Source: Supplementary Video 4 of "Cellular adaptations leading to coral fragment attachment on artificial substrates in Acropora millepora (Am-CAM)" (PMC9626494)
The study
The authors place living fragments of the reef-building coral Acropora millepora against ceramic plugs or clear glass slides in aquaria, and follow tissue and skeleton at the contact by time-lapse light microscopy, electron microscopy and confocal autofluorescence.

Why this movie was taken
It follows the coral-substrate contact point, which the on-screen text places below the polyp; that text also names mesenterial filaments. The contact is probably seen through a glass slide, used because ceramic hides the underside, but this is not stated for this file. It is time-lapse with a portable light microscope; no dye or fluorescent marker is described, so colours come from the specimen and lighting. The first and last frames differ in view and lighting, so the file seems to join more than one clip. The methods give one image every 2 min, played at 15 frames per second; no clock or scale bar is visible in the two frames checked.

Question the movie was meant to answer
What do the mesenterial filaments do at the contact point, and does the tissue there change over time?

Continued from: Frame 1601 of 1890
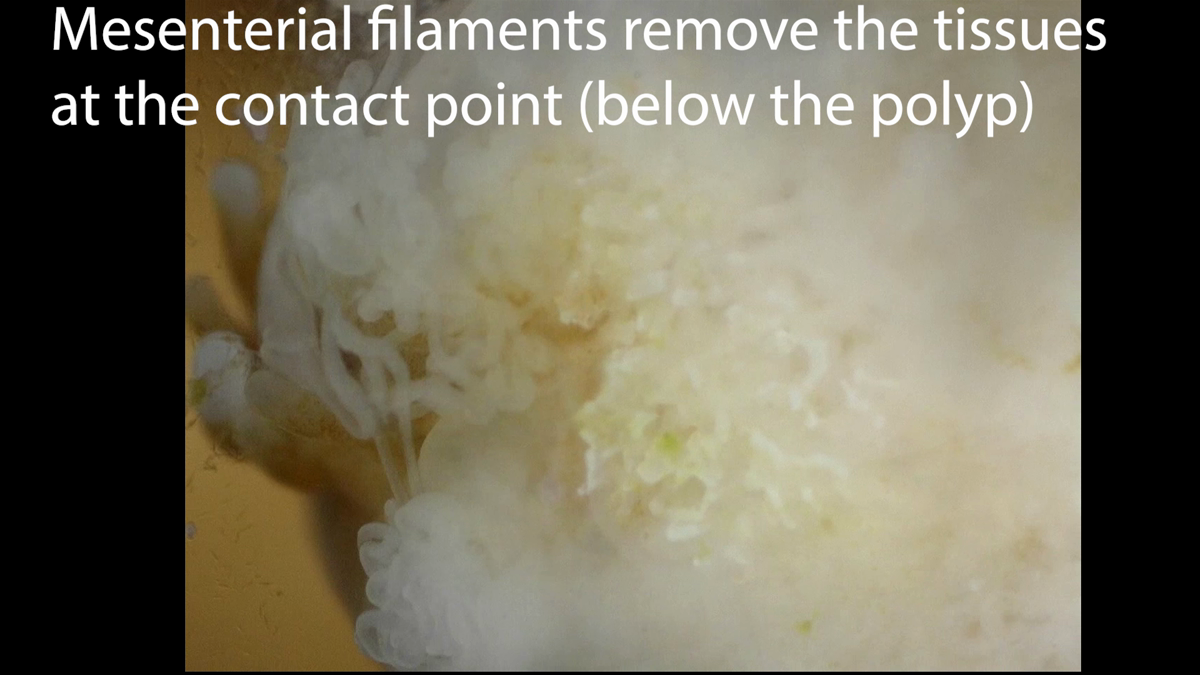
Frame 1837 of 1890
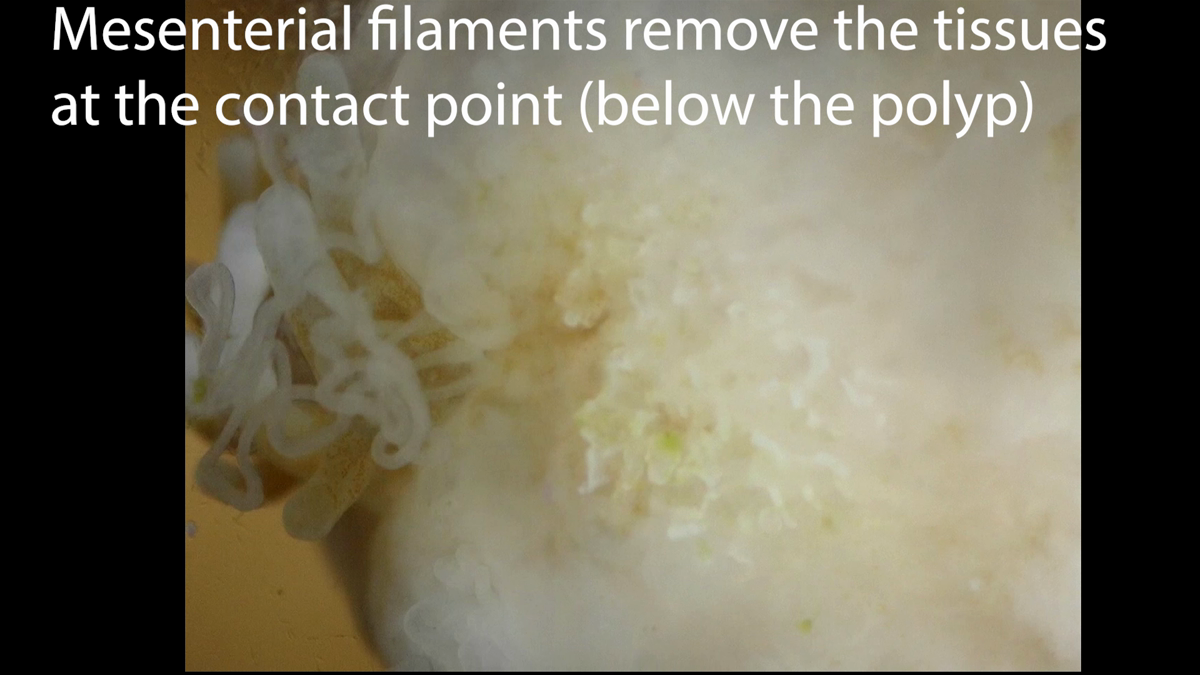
The coral is shifting its filaments off the contact and onto the neighbouring polyp at the tissue edge. Cords reached past the margin as long paired strands, coiled up, were drawn straight again across the polyp, and now hang there in loose loops. The coiled mass farther along the edge persisted for most of the interval, then largely cleared late, leaving a smooth pale surface. The earlier withdrawal from the rim was therefore only temporary.

The polyp stays active under this traffic. Blunt tentacles, finely speckled with probable symbionts, repeatedly extend and bend, and one briefly pointed its pale tip toward us. Their intact outlines suggest that healthy epidermis tolerates its own filaments, perhaps because discharge and secretion need local cues such as damage or compression.

At the centre, the ridges and green speck stay fixed, and brown tissue persists beside them as coils thin out. The filaments' attention has moved without visible further removal, so stripping there was probably mostly earlier or is too slow to see.

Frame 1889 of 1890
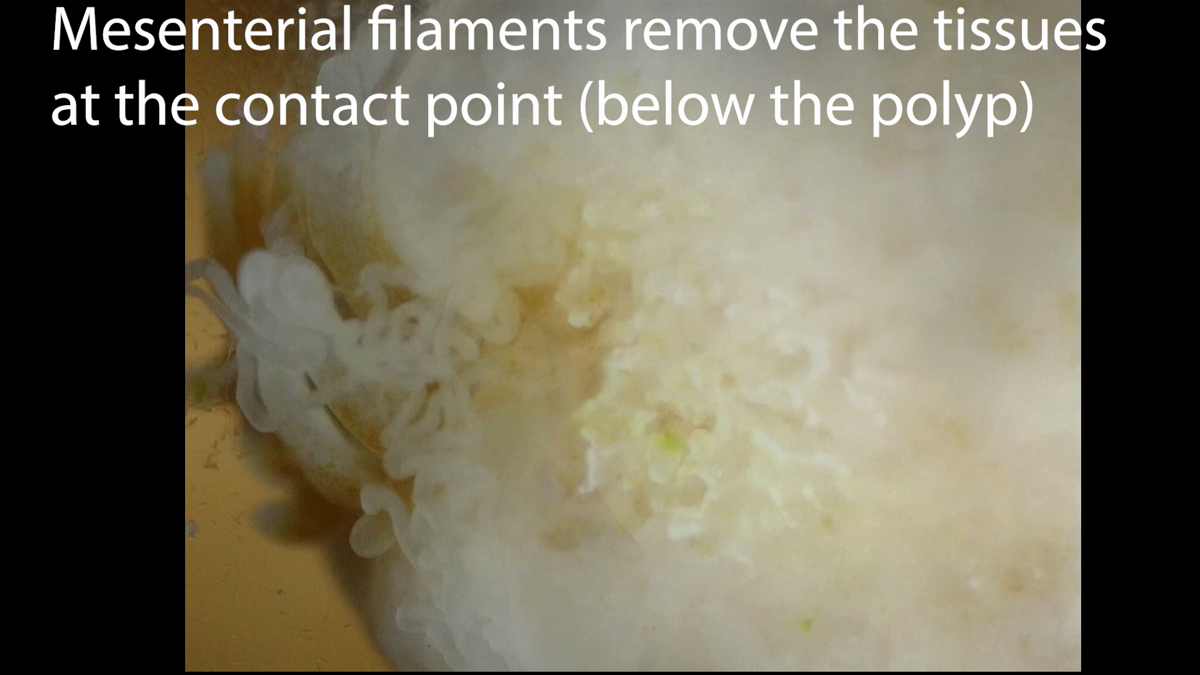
The coral ends the movie still sweeping its filaments over the tissue edge, with no sign of the contact healing over. Cords slid off the polyp partway through, exposing its rounded, pigmented body. One stretched straight from it to the neighbouring margin, and by the end tight coils had covered it again. At the stated imaging rate, these changes take tens of minutes, fitting repeated extension and retraction by mesenterial muscle, perhaps with ciliary gliding. Coils also returned along the margin that had just cleared, so the shift toward the polyp that I described was another temporary bout.

The polyp's tentacles and body wall keep bending and remain pigmented, again showing no obvious damage from filament contact.

At the centre, the bare-looking ridges and green speck stay fixed. Brown tissue beside them is more exposed as the overlying cords move, more likely uncovered than regrown. The movie thus shows persistent, mobile filaments around a stripped contact. It supports their role in removal but does not resolve digestion, and new skeleton joining the substrate is not seen.

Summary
The coral carries digestive filaments on the mesenteries inside its polyps and can push them out onto its own surface. Here it moves them in bouts over tissue pressed against the substrate, probably by mesenterial muscle and ciliary gliding. Times below assume each file frame is one image taken 2 min apart.

In the first clip (frames 1–925, about 31 h), the contact is already pale at the start. Filaments visit mainly the far end, most actively in frames 1–150 and again from about 530. The pigmented border retreats slightly by frame 237. A smooth central area gains a rounded outline and then a brown rim by frame 709, when the caption calls the hole complete. The border and margin swing outward twice, near frames 375–480 and from about 893. The first swing reversed; the clip ends during the second.

The second clip (929–1361, about 14 h) shows massed filaments clearing from and flooding back over the rim. The third (1365–1889, about 17 h) shows similar bouts around a nearly unchanged, stripped-looking centre. The clips' order and whether they share a fragment are unknown, so they cannot be read as one timeline.

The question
The movie answers it partly. Filaments clearly gather at the contact, coil, straighten, withdraw and return; frames 929–1361 and 1365–1889 show this best. Tissue change is weaker: a small local retreat by 237 and sharper definition by 709, while the widening by 925 is probably a repeat of an earlier reversible movement. In the second clip, brown remnants come and go with no net loss, so moving filaments probably hide and reveal them. The captions state that filaments remove tissue, and in two other corals filaments are reported both to clean wounds and substrate and to break down redundant contact tissue (PMC12567118). Either role fits here, but digestion is never resolved and the patch was already pale at frame 1. No healing or new skeletal attachment is visible.

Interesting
Rim tissue and a neighbouring polyp stay pigmented and mobile under repeated filament contact (1165–1361, 1601–1889). Digestion may need compression, damage or long exposure. I am fairly confident of the sparing, but not of the cause. Filaments could be placed on intact, pressed and wounded tissue, followed by histology and protease assays.

The first clip's tissue margin moves outward twice, locally by about 4–6% of the crystalline area's width, starting about 17 h apart (375, 893). Both times the polyp was bent onto the contact, but three other bends (near 225, 617, 705) brought no such move. Fluid driven through the body cavity or contraction of the sheet could cause it. Confidence in the movement is high, in the cause low. Longer imaging from the side, with tracer particles in the cavity, would test this.

A green speck stays fixed among the bare-looking ridges (1365–1889), perhaps algae living in the skeleton, which are common in reef corals (PMC12289868), or a surface settler. Confidence is low. Chlorophyll spectra, sectioning and sequencing would identify it; longer imaging could test whether such algae delay tissue regrowth.

